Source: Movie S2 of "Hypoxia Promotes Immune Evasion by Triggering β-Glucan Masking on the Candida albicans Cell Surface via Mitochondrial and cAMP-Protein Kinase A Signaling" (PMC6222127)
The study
The authors grow the fungal pathogen C. albicans with normal or low oxygen, examine its cell wall and surface, and test how innate immune cells respond to it.

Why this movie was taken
It is one of 12 movies (4 from each of 3 mice) of the normoxic control condition. Wild-type C. albicans (SC5314), grown for 5 h with aeration and then fixed with thimerosal (so the yeast are dead and cannot grow), were mixed at 3 yeast per macrophage with live bone marrow-derived macrophages from C57BL/6 mice. Single greyscale panel that looks like transmitted light, with no fluorescent marker visible; the microscope was a spinning disk system. Images were taken every 1 min; the clock at top right (h:min:s) runs from 0 to about 1 h 56 min. The file has 176 frames, about 117 of them distinct, so some repeat. No scale bar. The caption says normoxic, but the main text cites Movies S1 and S2 without stating which condition each shows.

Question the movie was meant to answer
How do the macrophages and the normoxia-grown yeast interact over about two hours, and what happens to the yeast?

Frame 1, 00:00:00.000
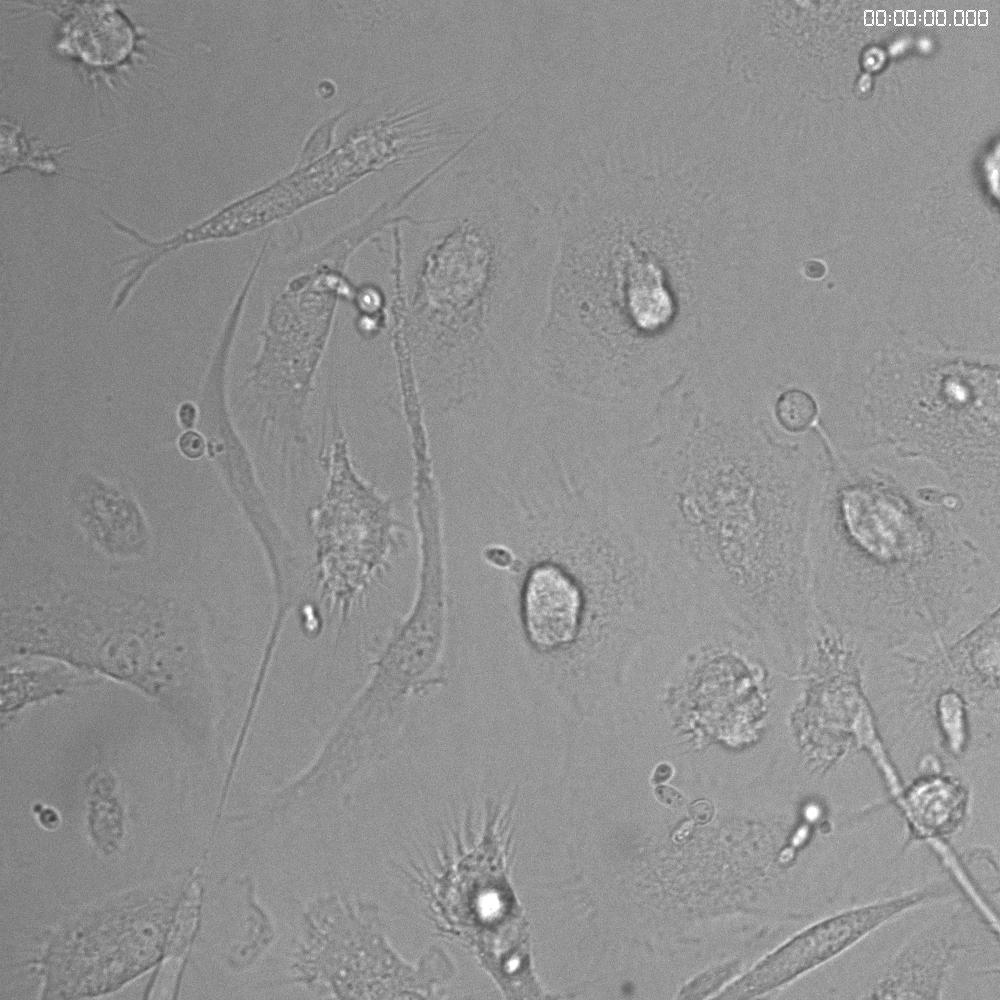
Bone marrow-derived macrophages are meeting *C. albicans* yeast that were fixed after growth with oxygen. The yeast wall has an outer mannan layer over β-glucan and chitin. In other work, macrophages recognise these sugars through receptors such as Dectin-1 and mannose receptors, then drive actin-rich membrane around the particle to seal it in a phagosome. Thimerosal has killed the yeast, so they cannot form hyphae or resist actively. Apart from passive drift, any displacement must come from the macrophages, and the movie tests how readily they find, bind, engulf and process this wall.

At time zero the macrophages are adherent and varied: some are thinly spread with ruffled or spiky margins, others are drawn out into long spindles, and a few have thick, refractile bodies. Most of the identifiable yeast appear to be outside cells, singly or as mother-bud pairs and short chains, showing that they were dividing when fixed. Several already touch macrophages, including a pair beside a spindle-shaped cell and a chain of about four at the edge of a flat one. Others lie free, so capture is just beginning. Bright bodies inside a spiky macrophage near the bottom could be early uptake or vacuoles; a single frame cannot tell, nor can it separate yeast lying on top of a cell from yeast inside it.

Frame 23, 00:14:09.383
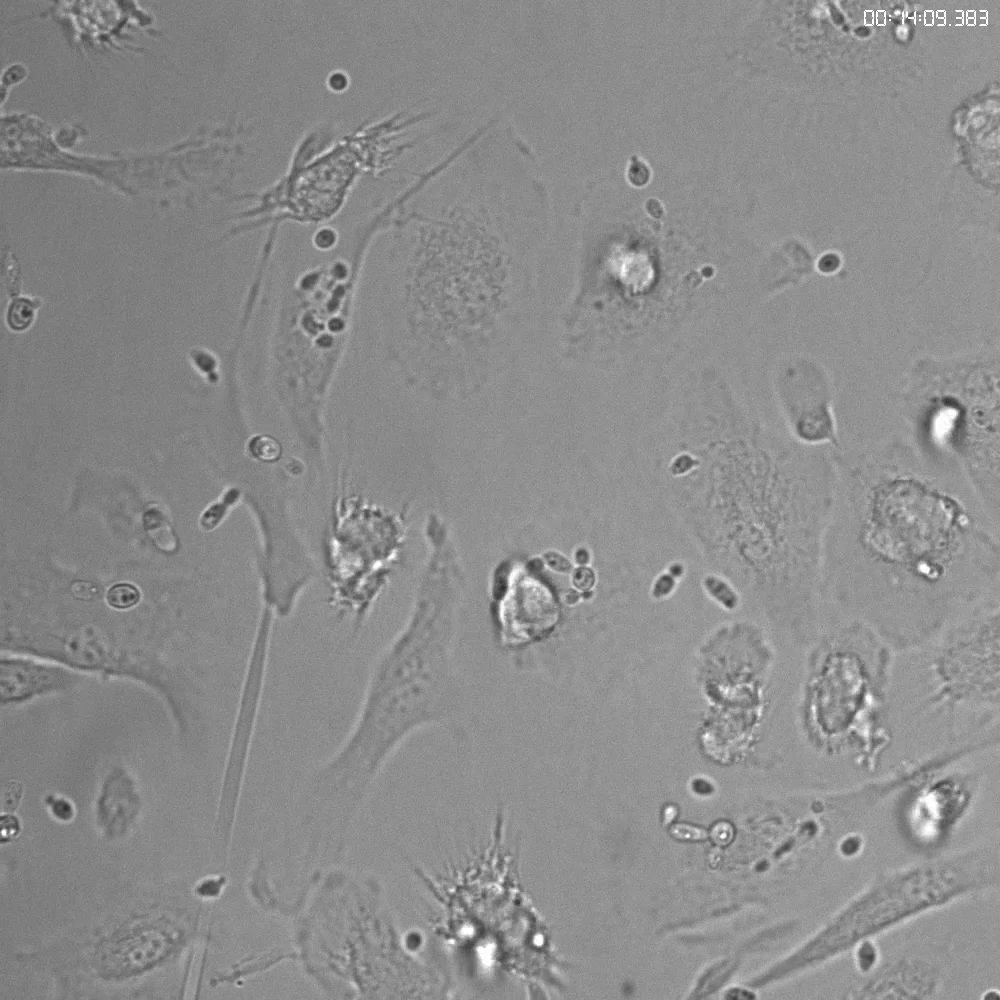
The macrophages have moved from touching yeast to engulfing them, most clearly in the flat cell that held a chain at its upper margin. That cell draws the chain in between about 2 and 5 minutes; one yeast still sticks out at 4 minutes, and by 6 minutes a cluster sits within its outline. The flat lower-right macrophage takes a three-yeast chain that juts from its margin at 3 minutes and lies within its outline by 7. In other work, macrophages needed about 4 minutes to engulf killed *C. albicans* yeast (PMC3305454). About seven yeast bodies are now packed in the first cell; they have lost the bright rim that free yeast show and stay with the cell, which fits phagosomes better than yeast resting on top. Because the yeast are dead, the pull must be the macrophage's, probably actin-driven cup closure followed by myosin-driven inward transport.

Many more yeast now lie among the cells. They cannot have divided, so they have settled from the medium. One newly arrived branched group ends up against a thick macrophage's body, but its uptake is not yet clear. The spindle-shaped macrophages retract long processes, which brings new membrane into contact with prey. Several yeast near or touching cells remain apparently uningested, so capture varies between cells.

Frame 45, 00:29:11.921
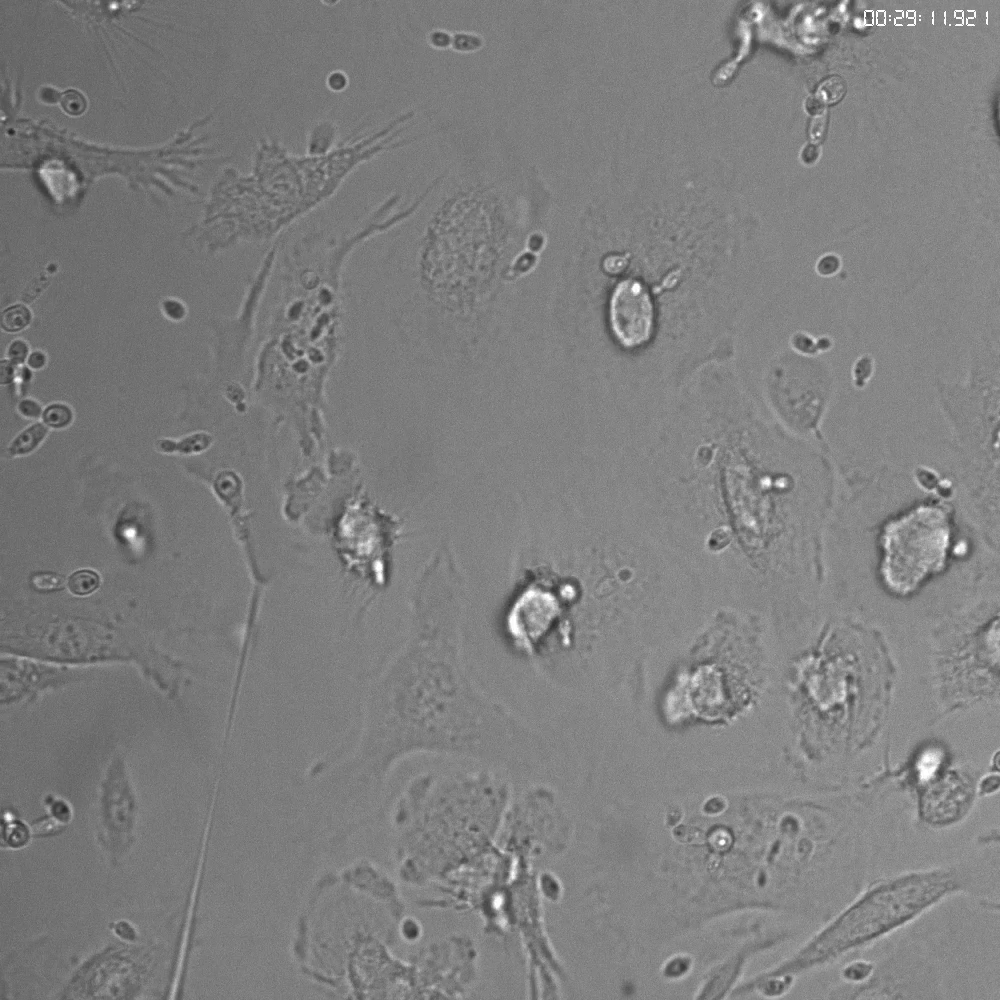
The macrophages are now reeling in yeast from a distance, using thin sheets of spread membrane to bring prey toward the cell body. One refractile macrophage in the upper centre began with yeast near the far edge of its thin skirt; by 21 to 24 minutes yeast sit against its body. The thick central macrophage draws its branched group close against itself, and the gap to a mother-bud pair that lay free narrows. That pair loses contrast by 29 minutes as a faint lamella reaches it, which could mean membrane under or over the pair, or only a small change in its height. Slow, directed movement of dead prey fits receptors gripping the wall and actin flow carrying them inward, although some sideways pushing is possible.

The flat cell keeps its yeast cluster, and the yeast remain distinct, so digestion is not yet visible. The spiky macrophage near the bottom spreads into broad ruffled lobes from about 21 minutes, enlarging its search area. Fresh yeast still settle, and many remain uncaptured.

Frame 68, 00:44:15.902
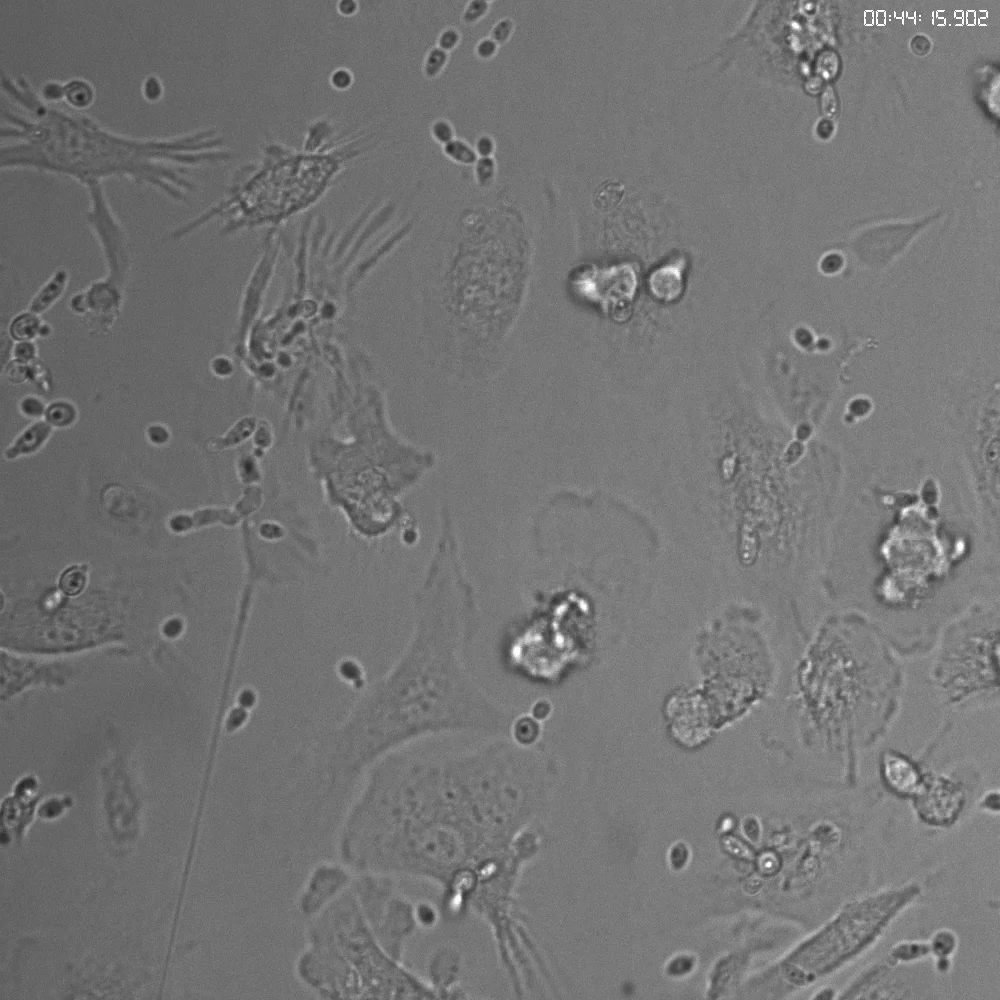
The macrophages are now binding more prey and dragging it to their margins, though most of these captures are not yet complete. The thick central macrophage takes hold of the mother-bud pair it was approaching. The pair is sharp again at 31 to 32 minutes, so it was not yet sealed in; it is against the cell's side by 39 minutes as the spread cell rounds up, and can no longer be told apart from the bright bodies at the cell's upper edge by 44. Actomyosin contraction probably pulls such bound yeast inward. The granular macrophage right of centre holds an elongated yeast and a budded one at its margin; by 41 to 44 minutes, as the cell flattens, both brighten and overlap its edge, which membrane creeping over them or a change in height could explain.

Near the top, a formerly refractile macrophage flattens and overlaps one end of a four-yeast chain, leaving the far end outside; long chains probably demand more membrane. The flat lower-right macrophage gathers its yeast into a rosette, consistent with transport along the cytoskeleton. The first cluster-bearing macrophage contracts, leaving straight retraction fibres. Captured yeast still look intact, so digestion is not evident, and many free yeast remain.

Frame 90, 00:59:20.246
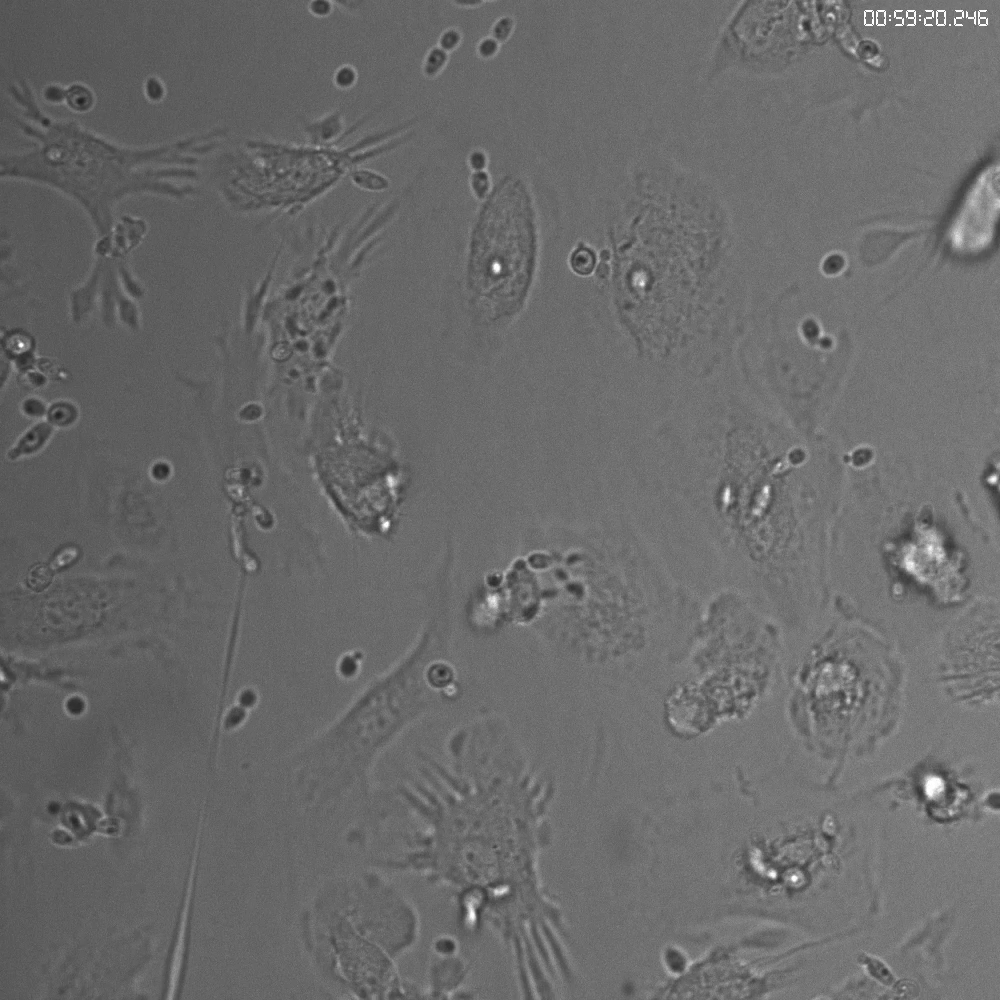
The macrophages are now spreading again around prey they pulled in while contracted, probably as actomyosin tension relaxes and actin-driven protrusion resumes. The thick central macrophage flattens from about 47 minutes, exposing several distinct yeast bodies. Some lie under or within its spread sheet without the bright rim of free yeast, which suggests that part of its branched group was internalised; others keep their rim at its edge and are probably only attached. The refractile upper-centre macrophage also flattens, though a budded yeast stays at its edge.

The granular macrophage right of centre still has its elongated yeast sticking out from 46 to 51 minutes, gripped by one end and swinging. Within about two minutes, from 52 to 54, it pulls this yeast and its neighbour inside its outline, where they look brighter, though changed height could also alter contrast. A separate two-yeast chain stays half out at its upper side.

The top-right macrophage pulls its four-yeast chain sideways, and a pale sheath now surrounds the far end, probably membrane advancing along it. A round mother-bud pair that settled at about 37 minutes comes to rest on the neighbouring triangular macrophage. Engulfed yeast still keep their shape, so the wall is outlasting uptake.

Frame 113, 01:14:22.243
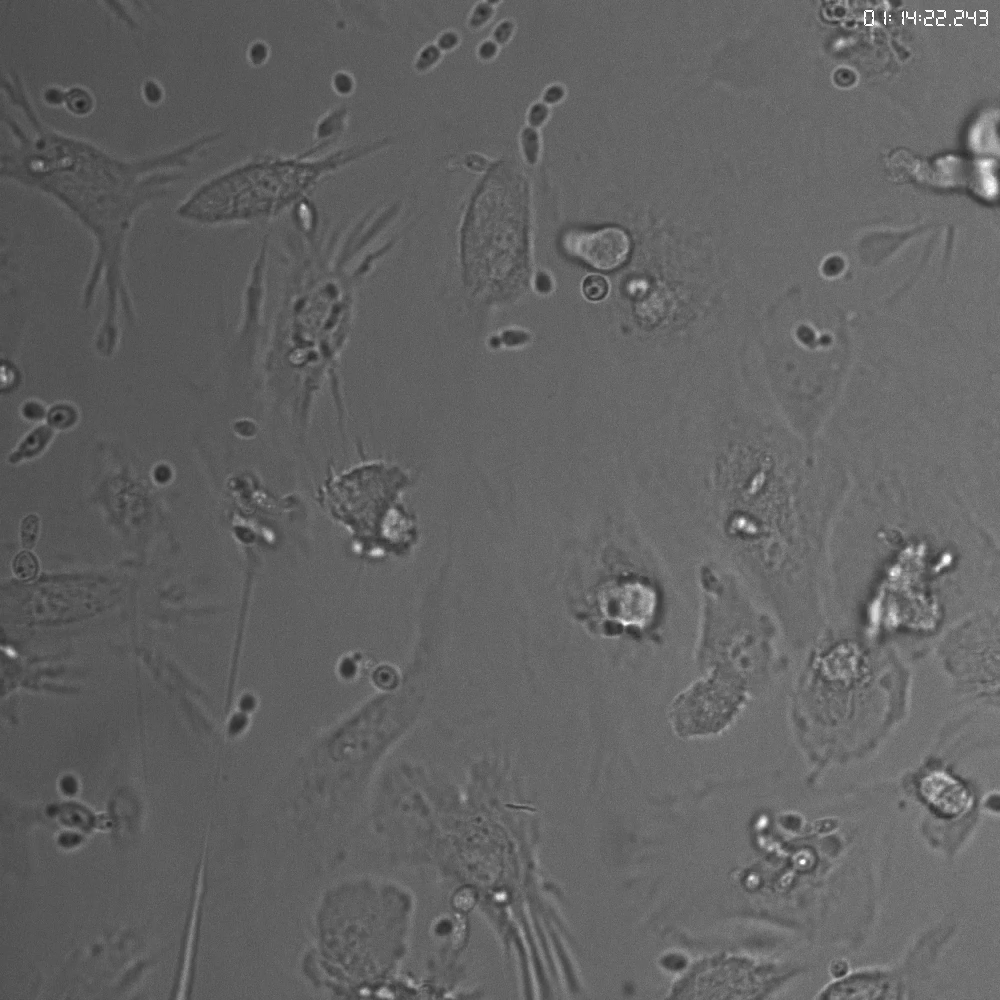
The macrophages now finish two slow captures by advancing membrane along prey they had gripped by one end. The granular macrophage right of centre held a mother-bud pair half in, with the outer yeast dark and the inner one bright. The dark end fades at about 72 minutes, and by 74 an elongated bright body with a small bud lies inside, probably because the membrane closed over the rest. The top-right macrophage draws in the far end of its four-yeast chain between 59 and 65 minutes; nothing protrudes afterwards, and elongated yeast bodies lie within its spread outline. The granular cell's other prey keep shifting and turning but stay intact, as phagosomes carried on the cytoskeleton might.

The clumped macrophage to its right binds a free yeast: the gap closes by about 66 minutes, but the yeast stays at the cell's edge, alternately dark and pale, so this is attachment rather than shown uptake. The thick central macrophage contracts again into a compact, refractile body with dark yeast around its edge, so at least part of its prey is probably still at the surface.

The lower-right macrophage spreads its rosette into separate, whole yeast, so visible wall breakdown is still absent. The kite-shaped macrophage leaves its overlying pair dark and almost stationary, showing that contact alone does not ensure uptake.

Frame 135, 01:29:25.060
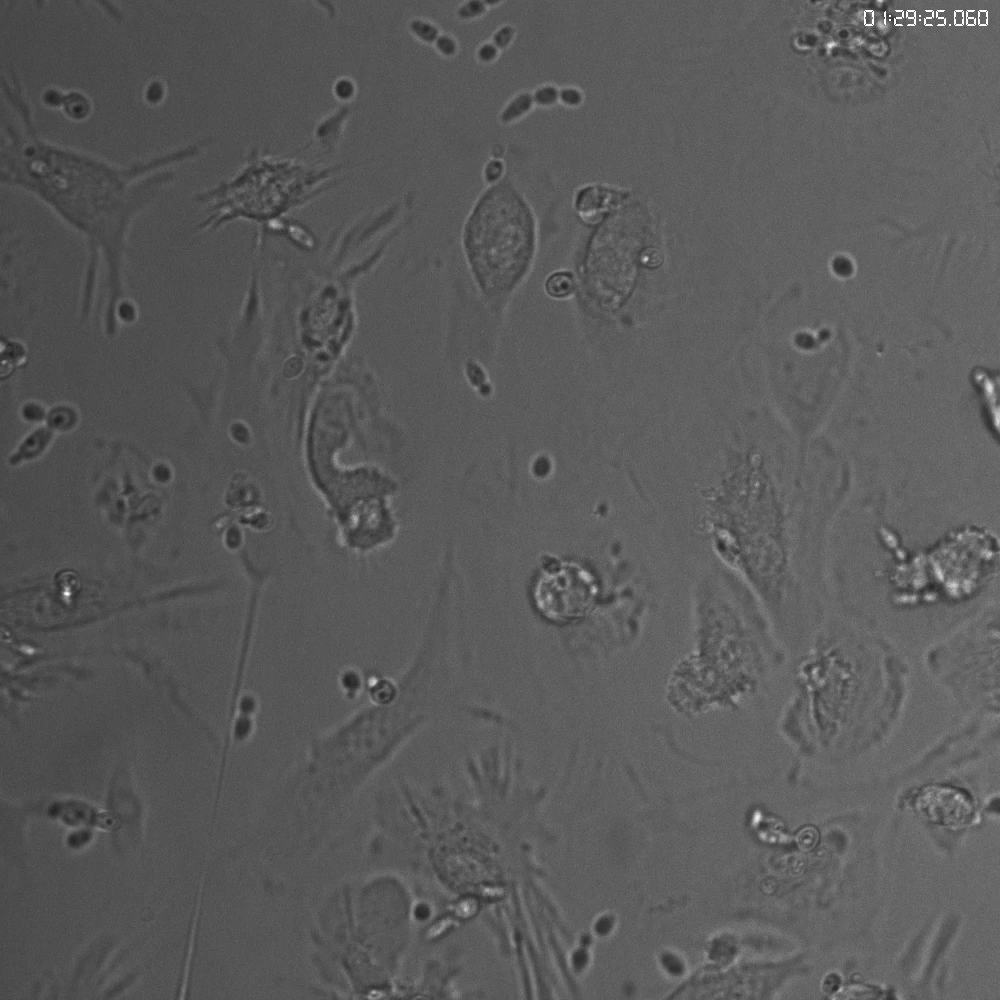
The macrophages are repositioning yeast they already hold, and some prey that seemed captured comes back out. The granular macrophage right of centre keeps the mother-bud pair it closed over last: the pair stays bright at the cell's upper end while the outline around it changes. Its two older prey do not stay in. As the cell contracts, the elongated yeast and its neighbour protrude from the lower side at 79 to 82 minutes, dark and rimmed like free yeast. They were therefore probably held in open cups or under a fold of membrane, although release from a closed phagosome cannot be excluded. Membrane then seems to advance over them again, and one elongated body remains at the margin.

The spindle-shaped macrophage at the left edge draws a two-yeast chain from its border onto its body by about 84 minutes; overlap or uptake would both fit.

The thick central macrophage shifts sideways, leaving dark bodies trailing behind it, probably on a retained lamella. The spiky macrophage to its left stays compact until 86 minutes, then quickly spreads a broad curved lobe, probably through renewed actin protrusion. A drifting three-yeast chain that had brushed a tapered macrophage moves away again, so brief contact did not hold it. Recognisable yeast remain whole.

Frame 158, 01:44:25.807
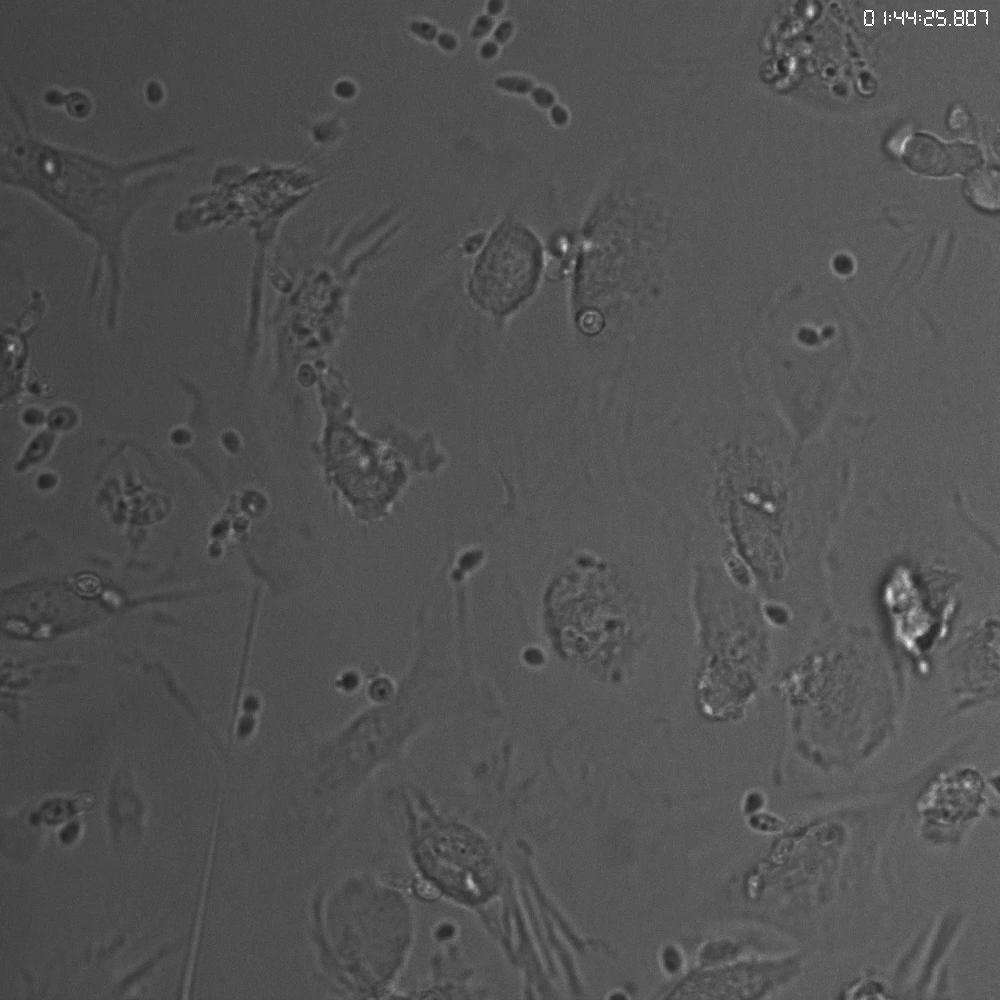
The macrophages are alternating contraction with spreading, and this sorts securely held yeast from those only attached. The granular macrophage right of centre shows the clearest sorting. Its bright mother-bud pair moves and turns as a unit within the outline from about 91 minutes, even as the cell narrows, which makes uptake convincing. Its two older prey look bright and covered at 90 to 92 minutes, but lie dark at the lower margin again from 97. At 1:42 one of them separates from the other, and by 1:44 it lies free, so the cell has lost prey it held for about an hour. The other stays at the margin, apparently uningested.

The thick central macrophage flattens between 89 and 94 minutes, and its trailing dark bodies now lie within or beside the spread cell, supporting the idea that a lamella tethered them. The lower-middle macrophage contracts from about 95 minutes; a bright elongated body overlaps it, swings out past its margin at 1:40 to 1:42 and returns, so it may be lying over the cell rather than inside. A two-yeast chain stays attached beneath.

The upper-centre macrophage shifts bright yeast toward its neighbour but keeps the budded one at its edge. The kite-shaped cell still leaves its pair unmoved. Recognisable yeast remain whole.

